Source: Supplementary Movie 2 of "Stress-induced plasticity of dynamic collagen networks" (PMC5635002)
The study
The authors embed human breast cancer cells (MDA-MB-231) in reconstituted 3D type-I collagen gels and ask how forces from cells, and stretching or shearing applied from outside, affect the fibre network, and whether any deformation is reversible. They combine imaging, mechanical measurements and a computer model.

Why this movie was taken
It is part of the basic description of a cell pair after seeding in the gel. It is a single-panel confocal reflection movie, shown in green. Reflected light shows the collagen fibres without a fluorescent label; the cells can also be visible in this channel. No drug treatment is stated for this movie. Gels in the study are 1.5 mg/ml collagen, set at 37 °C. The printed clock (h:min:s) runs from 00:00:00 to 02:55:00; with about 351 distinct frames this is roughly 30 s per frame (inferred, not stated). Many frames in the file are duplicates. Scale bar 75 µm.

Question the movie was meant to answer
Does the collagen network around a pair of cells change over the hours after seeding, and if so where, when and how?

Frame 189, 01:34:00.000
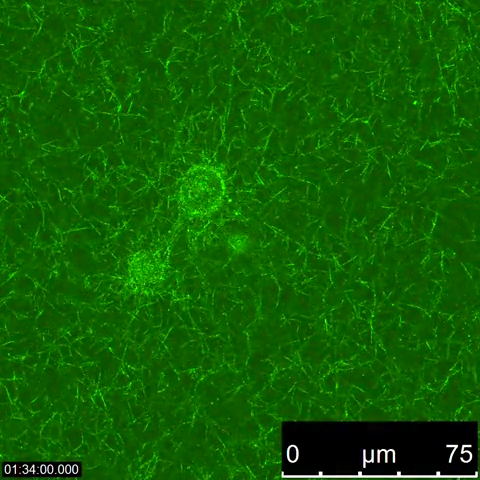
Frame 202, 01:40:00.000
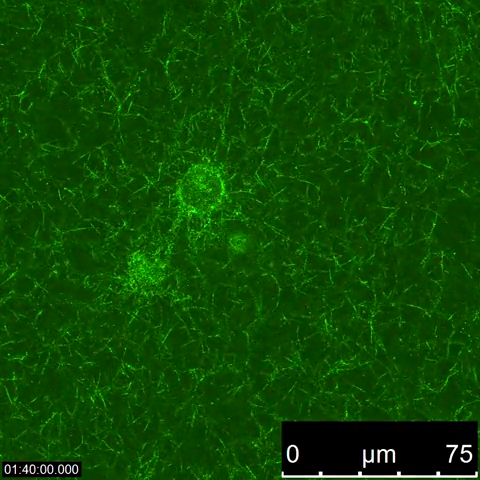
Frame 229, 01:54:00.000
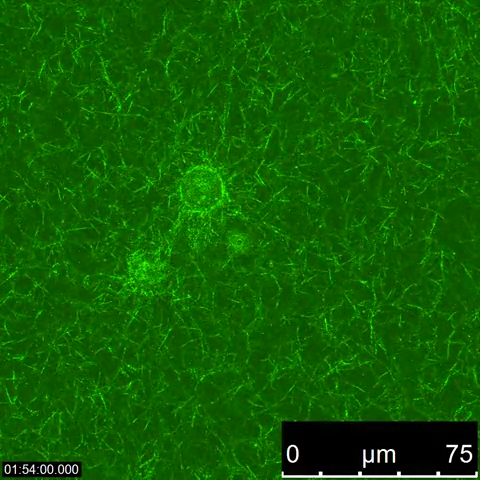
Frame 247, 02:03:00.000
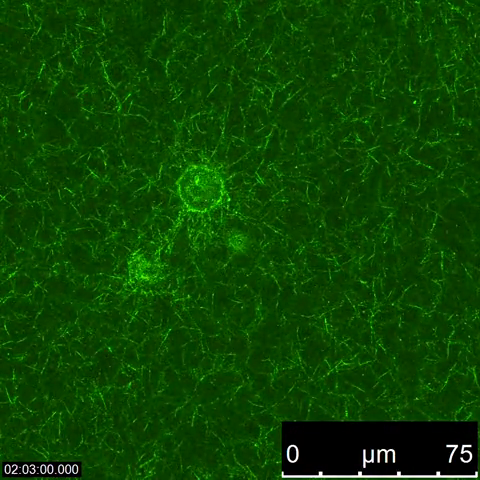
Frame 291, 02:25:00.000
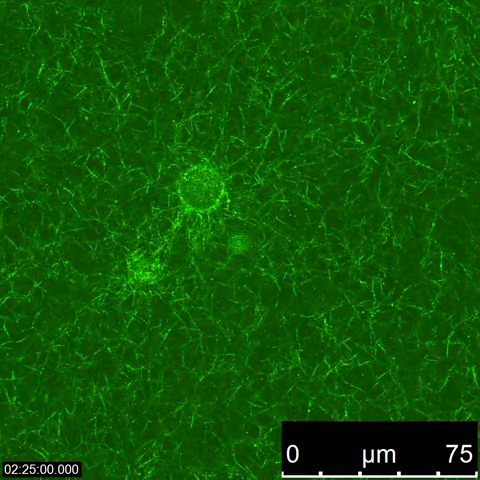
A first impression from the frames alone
The band strengthens in short jumps separated by plateaus, while cell spacing barely changes. Seen: the gap holds loose strands at frames 137-191, a distinct band by 201-229, and the clearest narrow band from 247-251. The notes measure rises within about 2 min at 97-99 and 121-123 min, to about three and then five times distant-gel signal, while spacing falls only from about 40 to 37.5 µm. Established: fibril networks buckle under compression and stiffen under tension. Inference: steady traction could cross a threshold where strands suddenly collapse together and densify, so a jump need not mean a jump in cell force. Bond slip or recruitment of a whole strand could also give steps. The main rival is a small axial shift bringing an existing bundle into the optical section.

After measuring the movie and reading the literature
Collagen band grows; two sudden steps unproven
In one filmed pair of cancer cells a collagen band builds up while the cells barely move closer, but of the two sudden "jumps" claimed in its strength one fades within minutes and the other is no bigger than ordinary slow fluctuation could give.

First, what is missing. This is one cell pair in one optical slice; no depth stack, force reading or second pair exists among the paper's movies. The test that could be run, whether either jump exceeds slow fluctuation, came out negative.

Two rounded breast cancer cells about 40 um apart pull on collagen, and a bright strand appears between them. The first reader proposed that it strengthens in short jumps between plateaus while the cells hardly approach, as if strands suddenly collapse together.

The growth is real: brightness of the gap above distant gel rises from 14.5 to about 35 units. Spacing falls from 40.7 to about 37-38 um, with no change beyond noise at either jump.

The staircase is not established. Fibre contrast does rise at both times, from 2.5 to 4.1 and from 3.0 to 5.2 times distant gel. The first rise is gone by minute 105 and is strongest beside the upper cell. A rounded loop under that cell and a shifting bright rim are seen then; that they cause the rise is inferred.

The second rise is the stronger case. It lasts, no distant patch of 200 matched it at that minute (27% did at another time), and only the direction along the band shows it among 12 around the upper cell. Freely placed steps choose minute 120 in all four measures, and two free steps fit better than a ramp in three of four. Yet smooth ramps with the same slow noise produce steps as good in 7 to 14 of 25 simulations. It also weakens as the strip widens. So one rise of two persists, and none of two is proven to be a jump.

Imaging limits the claim further. Distant fibres change identity almost completely while sideways drift is only a few pixels, so the slice probably moves through the gel. No sudden whole-field shift occurs at either event. Background cycles contaminate simple ratios, and a whole-frame sharpness step at minute 125 helps frame 251 look clearest.

The source paper shows this pair in Fig. 1b, reports a plateau after about an hour and plots a noisy single-bundle rise in Supplementary Fig. 4A; jumps are not described. A later model predicts sudden band growth by buckling or snap-through, so the mechanism is already proposed.

Best reading: gradual, noisy growth in one slice (about 78%). A genuine abrupt densification near minute 120 remains possible (about 10%). Depth stacks of several pairs would decide.

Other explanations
1) Sudden buckling collapse or snap-through under steady traction (about 10%, second rise only). For: persists, local, spacing unchanged, step time agrees in 4 of 4 metrics; such jumps are predicted by a published model. Against: one event; first reverses; within autocorrelated noise; no force or depth data.
2) Abrupt axial shift of the whole field at the jumps (under 5%). Against: distant-fibre lag-2 correlation is ordinary at both (0.887, 0.896; ranks 0.31, 0.39). Slow depth change remains possible and is part of the best explanation.
3) Background artefact. The distant median cycles between about 50 and 100 with lengthening period (14 maxima), interference-like (inferred). Both rises fall on declining background and a plain band/background ratio follows it (r = -0.8 for increments). It does not explain the variance metric (r = -0.05).
4) Video compression. Whole-frame sharpness steps at min 124 to 125 (21.7 to 27.0) in both copies, no comparable step in brightfield. It helps frame 251 look clear but follows the second rise. Probably a codec refresh (inferred).
5) Stepwise traction or bond slip (a few per cent): no measurement bears on it.

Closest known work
Nearest: PMC11244807 (passages opened): model in which unstable buckling or snap-through suddenly grows densified bands; densification rises linearly with contraction to 35%, then changes markedly at 40%; cites tethers three to five times denser than surroundings. Same: the reader's mechanism. Differs: simulation, against contraction level, not time in a live pair.
PMC5635002 (opened; source): same pair; growth and plateau reported, no jumps.
PMC4909212 (passages opened): 3D reflectance traction microscopy of breast cancer cells; systematic displacement error below 0.5 um over 2 h. No band jumps in passages read.
PMC6414652 (not opened; search abstract only): sudden matrix recoil after adhesion failure, the opposite direction.
What is left as new: nothing demonstrated; only an unproven single rise at min 120-124.

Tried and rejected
Abrupt whole-field axial jump: rejected. Compression refresh as sole cause: rejected, too late, and the replayed copy, encoded slightly differently, gives nearly the same values. Background cycle as sole cause: rejected for the variance metric. Cells closing suddenly: rejected. My own fixed-time ramp-v-steps comparison proved too favourable to the ramp: free step times reverse it in 3 of 4 metrics, so it is no longer used as evidence against steps; the surrogate test replaces it. That test used only 25 surrogates per metric. Sensitivity: an injected 1.6-fold step in distant patches was detected in 73.5% with the fixed-time test; the surrogate test's power was not measured. Failed or cut runs: a check (redone in 9), spacing in 31 (redone in 36).

